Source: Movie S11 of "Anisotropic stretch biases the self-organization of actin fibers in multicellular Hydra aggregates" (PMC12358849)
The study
The authors dissociate body columns of adult Hydra vulgaris into cells, let the cells reaggregate into hollow balls that regenerate into animals over days, and study how actin fibers become ordered. They also perturb the topology, geometry and stretch of the tissue.

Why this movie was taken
It belongs to the stretch experiment. At about 24 hours postaggregation (hpa), LifeAct-GFP aggregates are embedded in 1 or 2% agarose touching a nylon thread, which is then pulled away to leave a cylindrical hole 200 µm in diameter. The aggregates were first imaged for actin; this is the later follow-up. It is bright-field only, so no fluorescent marker is shown. Two aggregates are shown side by side, each in its own agarose box. The printed clock runs from 45.00 to 88.23 hpa over 132 frames (about 20 min apart if evenly spaced). Scale bar 100 µm. The hole is not labelled in the frames.

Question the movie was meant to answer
How does each aggregate behave within the agarose box at these later times?

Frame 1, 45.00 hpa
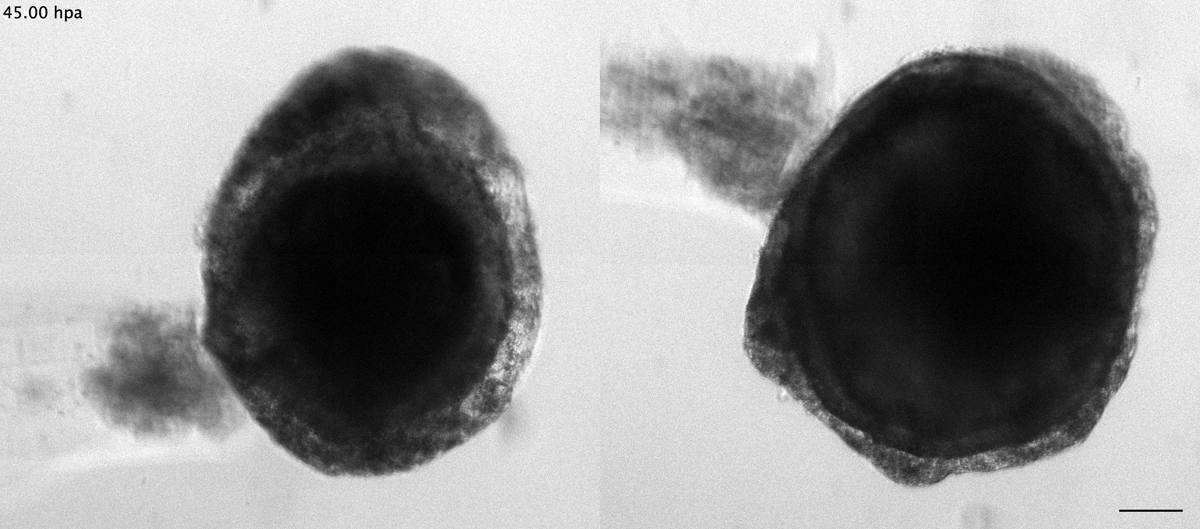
Each of these two balls of reaggregated Hydra cells is rebuilding an animal from scrambled tissue. In other Hydra work, the epithelial cells sort into outer ectoderm and inner endoderm, separated by mesoglea, around a fluid-filled lumen. Both layers carry contractile actin fibers at their bases, which in the adult run along the body axis in ectoderm and around it in endoderm. Water moved into the lumen inflates the ball, and contraction or rupture lets it shrink, so the shell is repeatedly stretched. The agarose resists that expansion everywhere except at the 200 µm hole, where tissue could bulge and stretch locally; in this study's earlier actin movie of the same experiment, a boxed aggregate does push tissue about 100 µm into its hole and then collapses near 35 hpa. The follow-up asks whether the aggregates stay in, push through or leave their boxes.

At 45 hpa both aggregates fill cavities roughly 550–700 µm across, with no tentacles or evident body axis. A grainy rim with pale gaps surrounds each opaque body, widest in the smaller one, so much of it is probably shed cells and fluid between shell and agarose. Bright-field cannot show whether the opaque body is thick endoderm, a lumen packed with cells and debris, or both. Beside each one lies a loose, blurred mass in a band about as wide as the thread, so this is probably the hole. Its grainy texture suggests shed cells rather than a coherent epithelial bulge, but an out-of-focus tissue protrusion remains possible.

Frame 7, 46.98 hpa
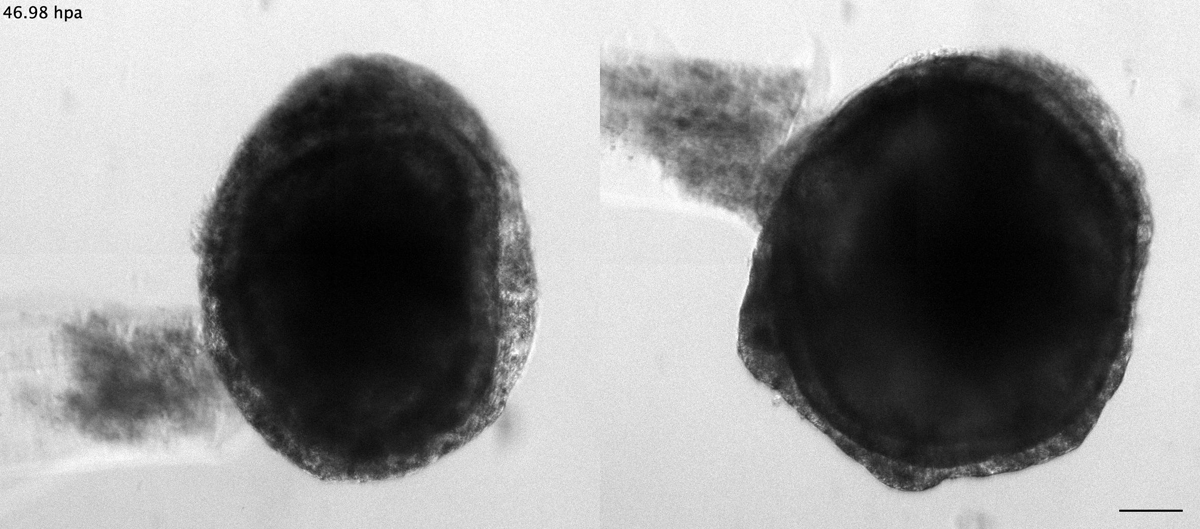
Both aggregates are filling inside their boxes, the smaller one fastest. Its opaque body lengthens from about 375 to 490 µm, nearly all in the first hour, and widens from about 340 to at least 375 µm, while the outer outline barely moves. A smooth, layered border now shows around that body. The likely cause is water moving osmotically into the lumen and stretching the epithelial shell after an earlier deflation; relaxation of a contracted shell could contribute, but usually takes minutes.

The rim thins as the body expands within it, as expected if it is mostly shed cells and debris filling the agarose cavity. The loose mass in the presumed hole also shifts outward by a few tens of micrometres early on, then stalls, as if the expanding body displaced it. It remains grainy, with no coherent tissue bulge there.

The larger aggregate already nearly fills its cavity, so inflation is not synchronised between the two. From about 46.3 hpa it starts to push a low, faint bulge with a smooth edge into the mouth of its hole, the one place without agarose support. Lumen pressure is the likely drive.

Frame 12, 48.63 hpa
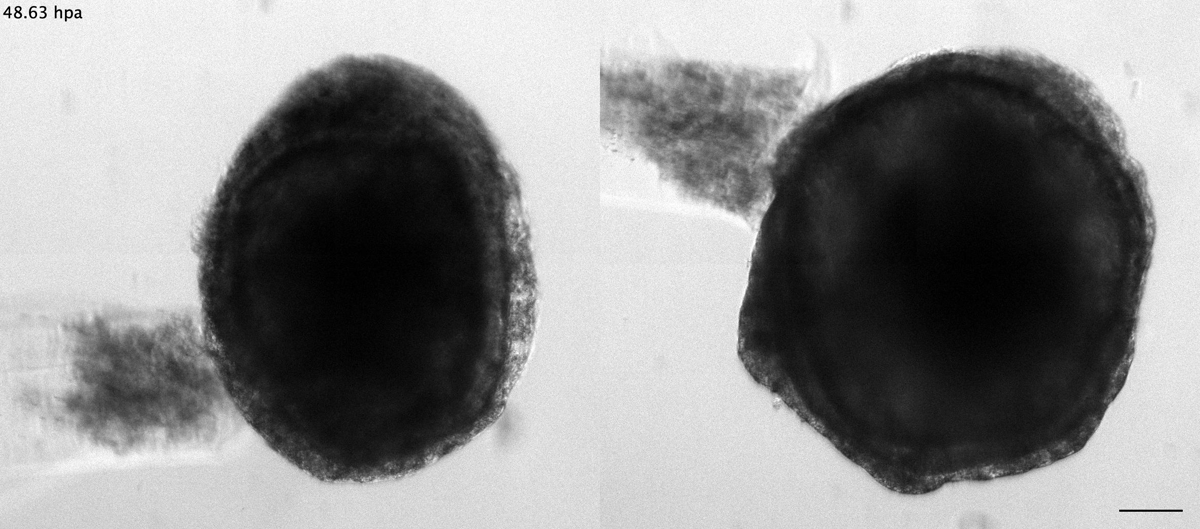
The larger aggregate pushes its low bulge farther into the mouth of the hole, then pulls it back. By 48.30 hpa a dome with a smooth, curved border stands about 50 µm beyond the body, crowding the loose mass, and the tissue behind it lets more light through, as a stretched, thinner shell over fluid would. By 48.63 hpa the dome is gone, so a build-up of about two hours is undone within 20 minutes. Lumen pressure probably drives the bulge where agarose gives no support; actomyosin contraction, or a leak, could then reverse it. I see no tear or expelled material, and the body does not shrink: it becomes slightly rounder and about 10 µm longer. That favours contraction returning the dome's fluid to the lumen.

The loose mass stays put as the dome leaves, opening a pale gap, which supports detached debris.

The smaller aggregate's inner border shifts back and forth with little net growth, so its inflation has slowed; it sends no bulge into its hole.

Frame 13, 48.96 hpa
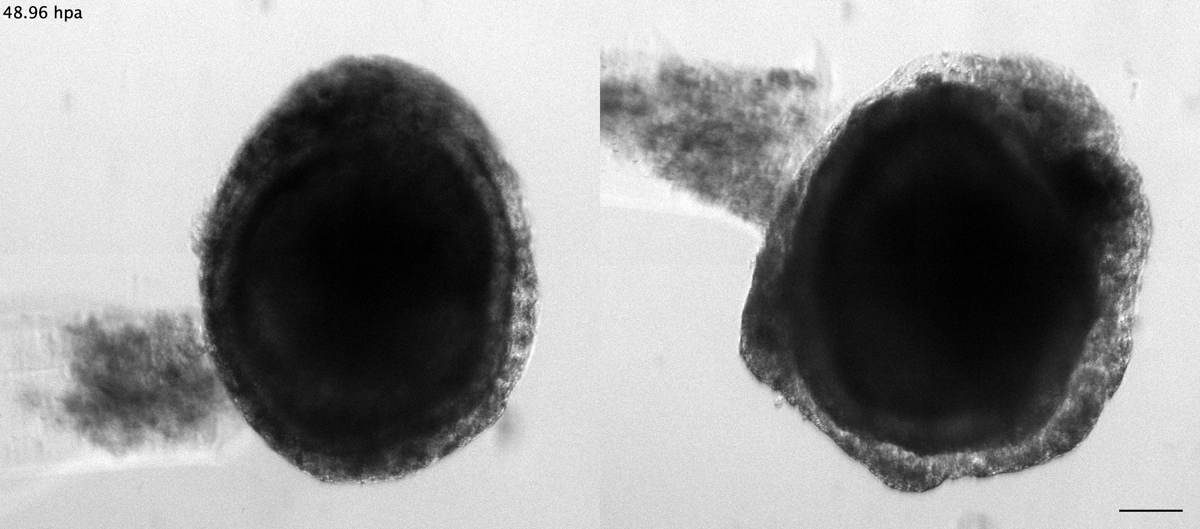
The larger aggregate abruptly deflates, most likely because its shell ruptured and let lumen fluid escape. Within 20 minutes its opaque body narrows from roughly 630 to 480 µm and shortens from about 670 to 590 µm, which would halve its volume if depth shrinks like width. The outer outline barely moves, so the body has pulled away from a cavity that keeps its shape, leaving a broad, grainy gap, probably fluid with shed cells. A dense clump now sits in that gap on the flank away from the hole. It may be material expelled through the tear, though a pinched fold of tissue could look similar, and no tear is resolved. In regenerating Hydra fragments, ruptures open when actomyosin contraction adds tension and pressure to an inflated shell [PMC11925399]. The dome's retreat just before this collapse would fit such a contraction, but the sampling cannot link the two.

Debris in the hole becomes patchier, perhaps stirred by displaced fluid. The smaller aggregate shrinks slightly at most.

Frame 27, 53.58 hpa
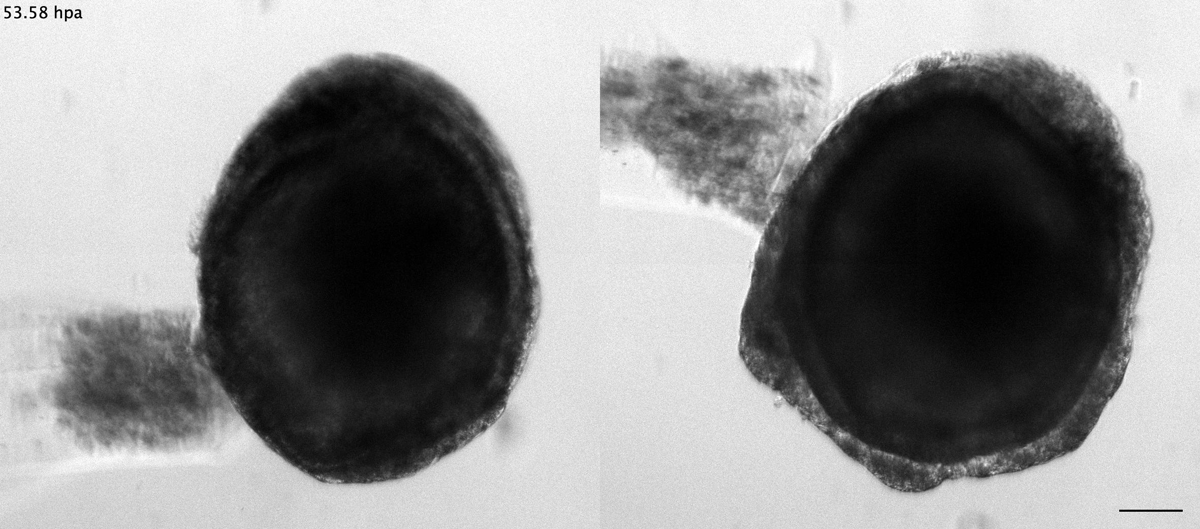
The larger aggregate has resealed and is slowly refilling, so the suspected rupture was survivable. Over 4.6 hours its body widens from about 470 to 520 µm and lengthens slightly, still short of its size before the collapse. The loss took 20 minutes and the partial recovery takes hours, as expected if water is drawn osmotically into a lumen enclosed by a closed epithelium. In other Hydra spheroids, torn epithelium likewise closes and inflation restarts. As the body swells, the shell shows a smooth, layered border around a slightly paler interior, consistent with a fluid-filled lumen, although fewer cells in the light path would look the same.

The dense clump on the flank loses its outline within about two hours as the body expands against it. Expelled cells could have been flattened or dispersed, or a fold could have opened out; this does not settle which.

The smaller aggregate also swells modestly and lets more light through. Neither sends a clear bulge into its hole, and debris remains there.

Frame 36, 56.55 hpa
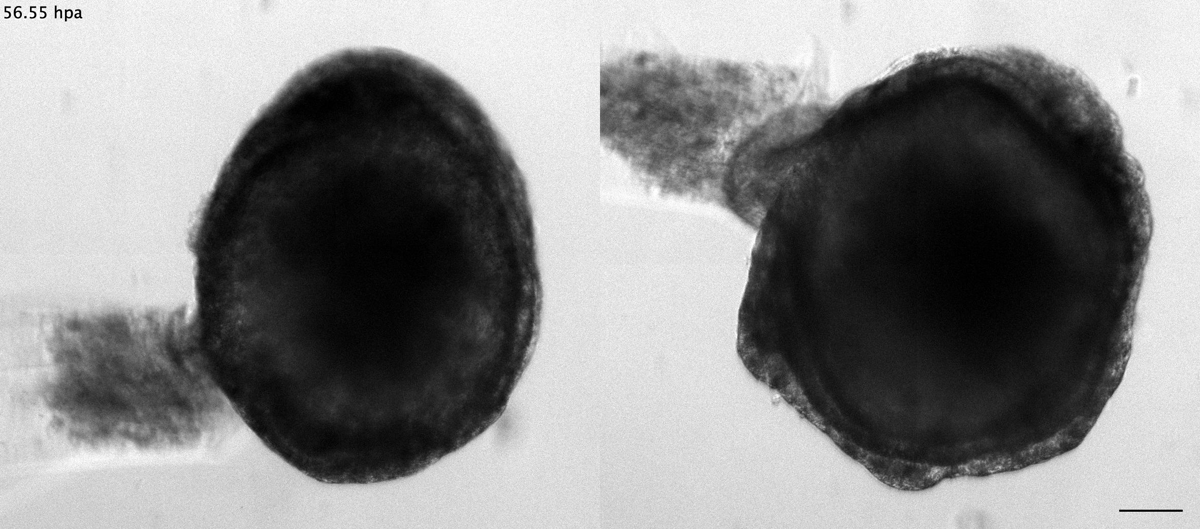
The larger aggregate has refilled enough to press against its agarose wall, and it is again pushing its shell into the hole, now much farther than in the first bulge. While the body widens from about 520 to 560 µm and closes most of the remaining gap, a dome emerges near 55 hpa and extends roughly 100 µm by 56.55 hpa, growing quickly and then slowing. Its base is about as wide as the 200 µm hole, and its smooth border around a paler interior indicates coherent epithelium rather than debris. Bulging only after the cavity is nearly filled favours lumen pressure acting where agarose support is missing, so this patch is probably stretched most. Active tissue migration is less likely but not excluded. A dark line running from the body into the dome may be a fold or the inner layer.

The smaller aggregate lets slightly more light through but barely enlarges. A small dark tuft appears at its hole mouth, either shifted debris or an early protrusion.

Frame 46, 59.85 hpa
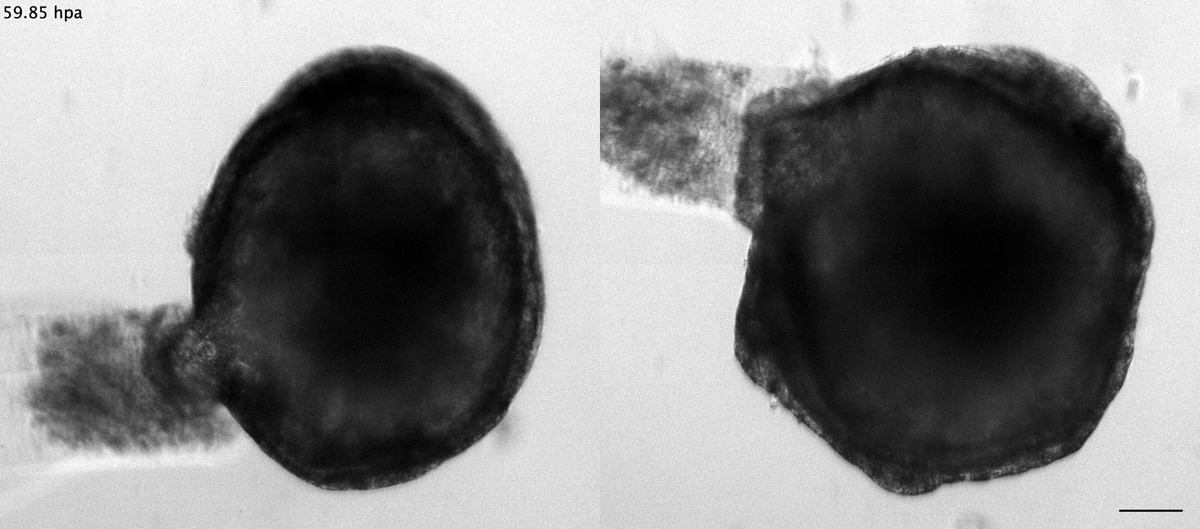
The smaller aggregate now pushes its own shell into the hole, while the larger one repeatedly sends its dome out and draws it back. In the smaller aggregate, a rounded bulge with a dark border and paler, grainy interior grows mainly after 58.2 hpa to roughly 80 µm, and the debris shifts outward ahead of it. The dark tuft I noted earlier was therefore probably this protrusion starting. Its body stays inflated against the agarose, so lumen pressure is the likely drive.

The larger aggregate's dome partly retreats by 57.21 hpa, is back out by 57.54, stays out until 58.86, shrinks by 59.19, and re-emerges blunt-ended by 59.85. Its body stays full throughout, arguing against rupture. Actomyosin contraction and relaxation probably shuttle fluid between dome and lumen; the dome holds only a few percent of the volume, so the body need not visibly change. This patch of shell is therefore stretched cyclically.

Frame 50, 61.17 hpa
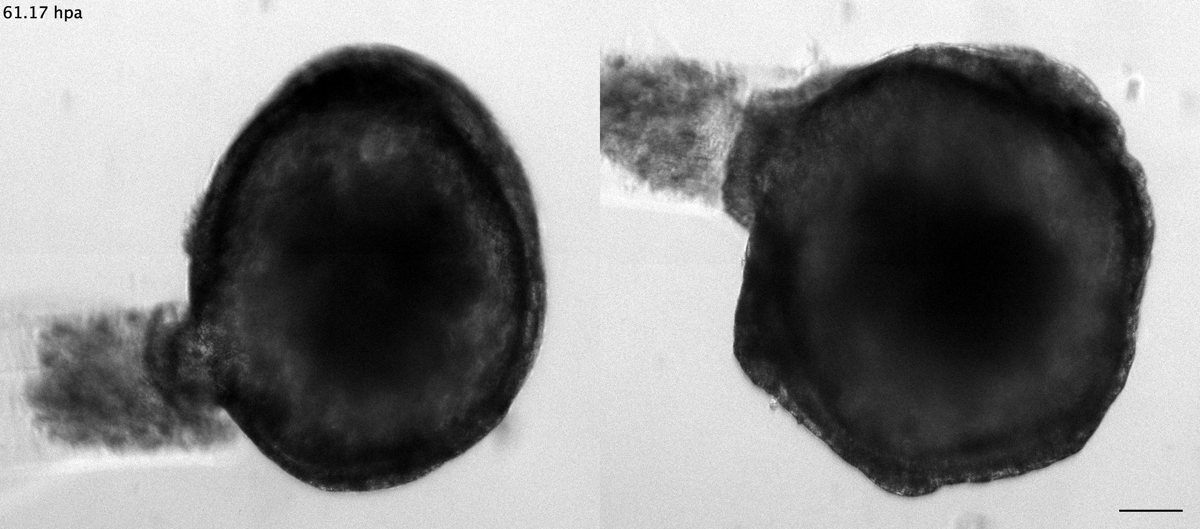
The larger aggregate keeps pumping its unsupported patch of shell through the hole. The dome is drawn nearly flush by 60.18 hpa, edges out by 60.51, balloons to about 100 µm by 60.84, then falls back to roughly 40 µm by 61.17. The body keeps its size and agarose contact, so leakage remains unlikely. Contraction elsewhere in the shell probably drives fluid into this soft spot, and relaxation there or contraction of the dome itself returns it. In other Hydra tissue, contractions take seconds to minutes, so frames 20 minutes apart cannot give their rhythm.

At full extension the dome shows a continuous wall, roughly 40–50 µm thick, around a paler interior, supporting a fluid-filled epithelial pouch. The dark line I noted at 56.55 hpa was probably this wall's inner border rather than a fold.

The smaller aggregate's bulge pulls in slightly at 60.51 hpa and recovers, with no net growth.

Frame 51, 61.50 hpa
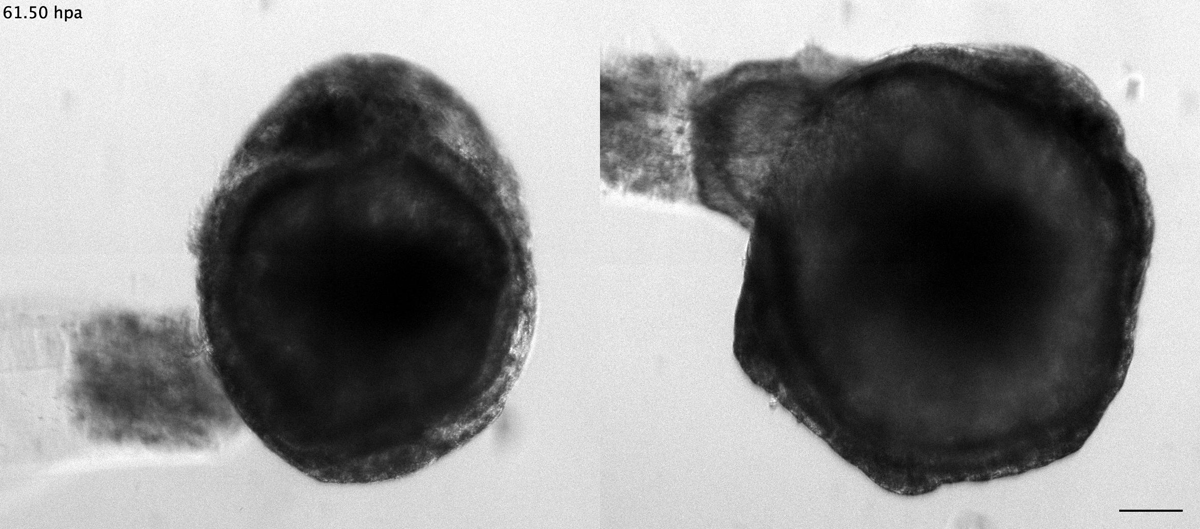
The smaller aggregate now collapses abruptly, as the larger one did at 48.96 hpa, most likely through a rupture that vents lumen fluid. Within 20 minutes its body shrinks from roughly 550 by 700 µm to about 470 by 520 µm, perhaps half its volume, and pulls its bulge out of the hole. The debris there is drawn back several tens of micrometres, as if fluid followed the retreating tissue. The cavity outline also tightens slightly, suggesting the swollen body had been stretching the agarose elastically.

Grainy material fills the vacated space, with a dense clump at the end away from the hole. If this is expelled lumen content, the shell tore there rather than at its unsupported bulge, but no tear is resolved and a tissue fold could look similar.

The larger aggregate stays full and pushes its dome back out by about 50 µm, again walled around a paler interior, so its fluid shuttling continues independently of its neighbour.

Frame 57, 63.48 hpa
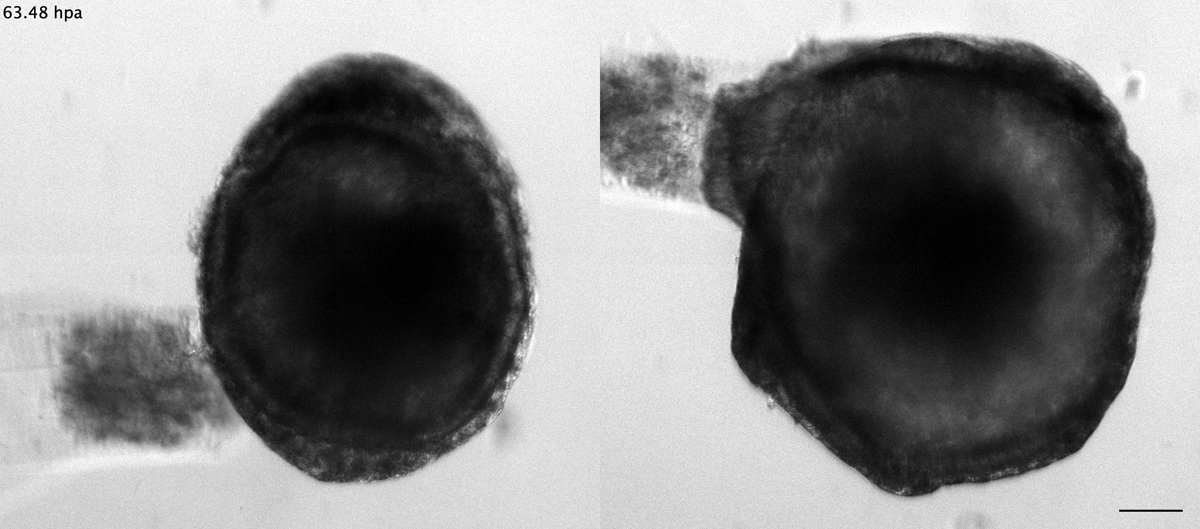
The smaller aggregate has resealed and is re-inflating, so its suspected rupture, like its neighbour's, was survivable. Its body grows from about 450 to 490 µm wide and lengthens by a similar amount in two hours, packing the dense clump beyond its end into a thinner dark cap; osmotic refilling behind a closed shell fits. Debris in the hole shifts outward by about 20 µm, as if displaced by the swelling, but no tissue bulge returns.

Refilling does not silence contraction. At 62.49 hpa the body is briefly misshapen, with its flanks indented, and by 62.82 it is smooth and rounded again. Contraction of part of a slack, underfilled shell is the likeliest cause; a small second leak is possible.

The larger aggregate keeps shuttling fluid through its dome, which reaches about 130 µm beyond the hole mouth at 61.83 hpa, then alternates between longer and shorter in successive frames. That regularity may be an artefact of sampling a faster cycle. Its body stays full and swells enough to push the agarose wall beside the hole outward by about 15 µm, again arguing against leakage.

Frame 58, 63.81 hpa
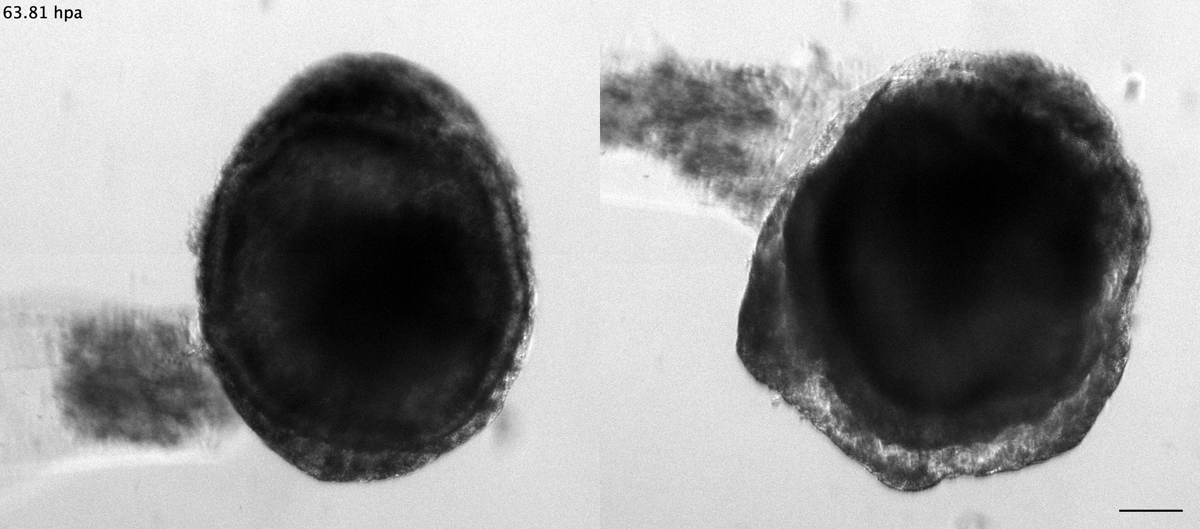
The larger aggregate deflates abruptly for a second time, about 15 hours after its first collapse, most likely by rupturing again and venting lumen fluid. Within 20 minutes its body shrinks from roughly 650 by 715 µm to 520 by 585 µm, about half its volume if depth follows width. The dome vanishes, leaving a flattened flank at the hole. Fluid shuttling cannot explain this, because the whole body loses volume with the dome. Refilling, hours of pulsing at full size, then sudden loss fits the inflation–rupture cycles known from unconfined Hydra spheroids.

Debris in the hole breaks up and spreads several tens of micrometres toward the body, probably drawn along by fluid following the retreating dome. Grainy material lines the vacated cavity, widest away from the hole, but no tear is resolved, so I cannot say whether the repeatedly stretched dome failed.

The smaller aggregate barely changes, so the ruptures remain independent.

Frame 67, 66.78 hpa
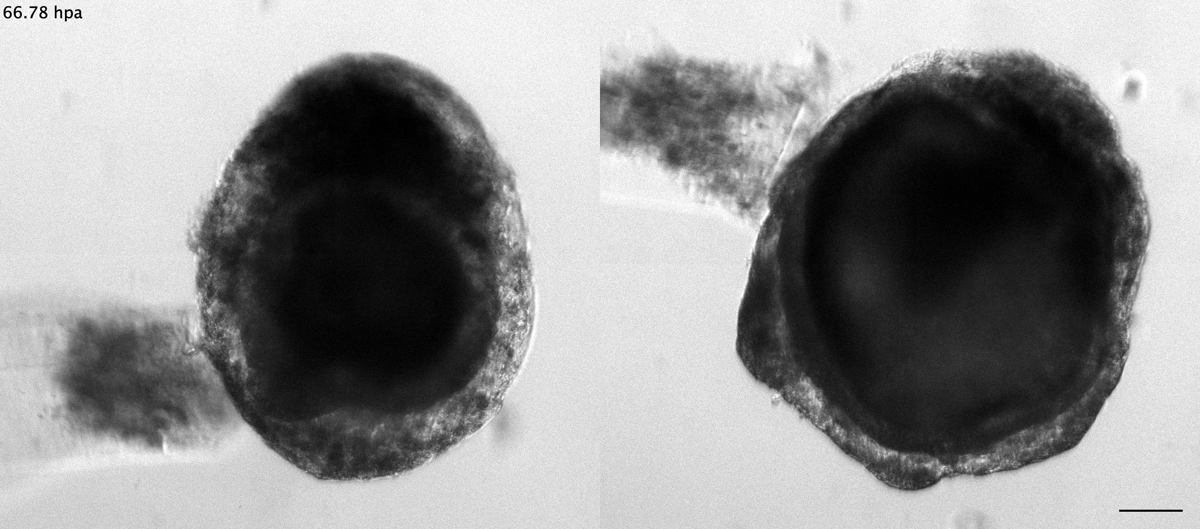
The smaller aggregate collapses again, only about five hours after its first deflation, most likely because its shell reopened and vented both fluid and solid contents from its lumen. Until 66.12 hpa it stays rounded and lets slightly more light through around a dense central mass, consistent with slow refilling. At 66.45 hpa one patch near the end away from the hole turns much paler, as a locally stretched, thinned wall would. By 66.78 the body has shrunk from roughly 480 by 520 µm to about 370 µm across, probably losing more than half its volume, while the cavity outline hardly changes. It fails well short of its earlier 550 by 700 µm and with no bulge in the hole, so a weak, recently healed site is a plausible cause. In other Hydra spheroids, contraction focuses stretch and rupture at particular sites [PMC11925399].

The dense central mass vanishes from the lumen, which lets more light through even though the shell has shrunk, and in the same 20 minutes the cap at the end away from the hole becomes thick and nearly opaque. The simplest reading is that dead cells and debris stored in the lumen were expelled through a tear at that end. The tear itself is not resolved.

The larger aggregate has evidently resealed: it rounds up, regains a smooth border around a paler interior and swells modestly, mostly in the first hour. It sends no dome into its hole while a gap remains around it, consistent with pressure-driven bulging.

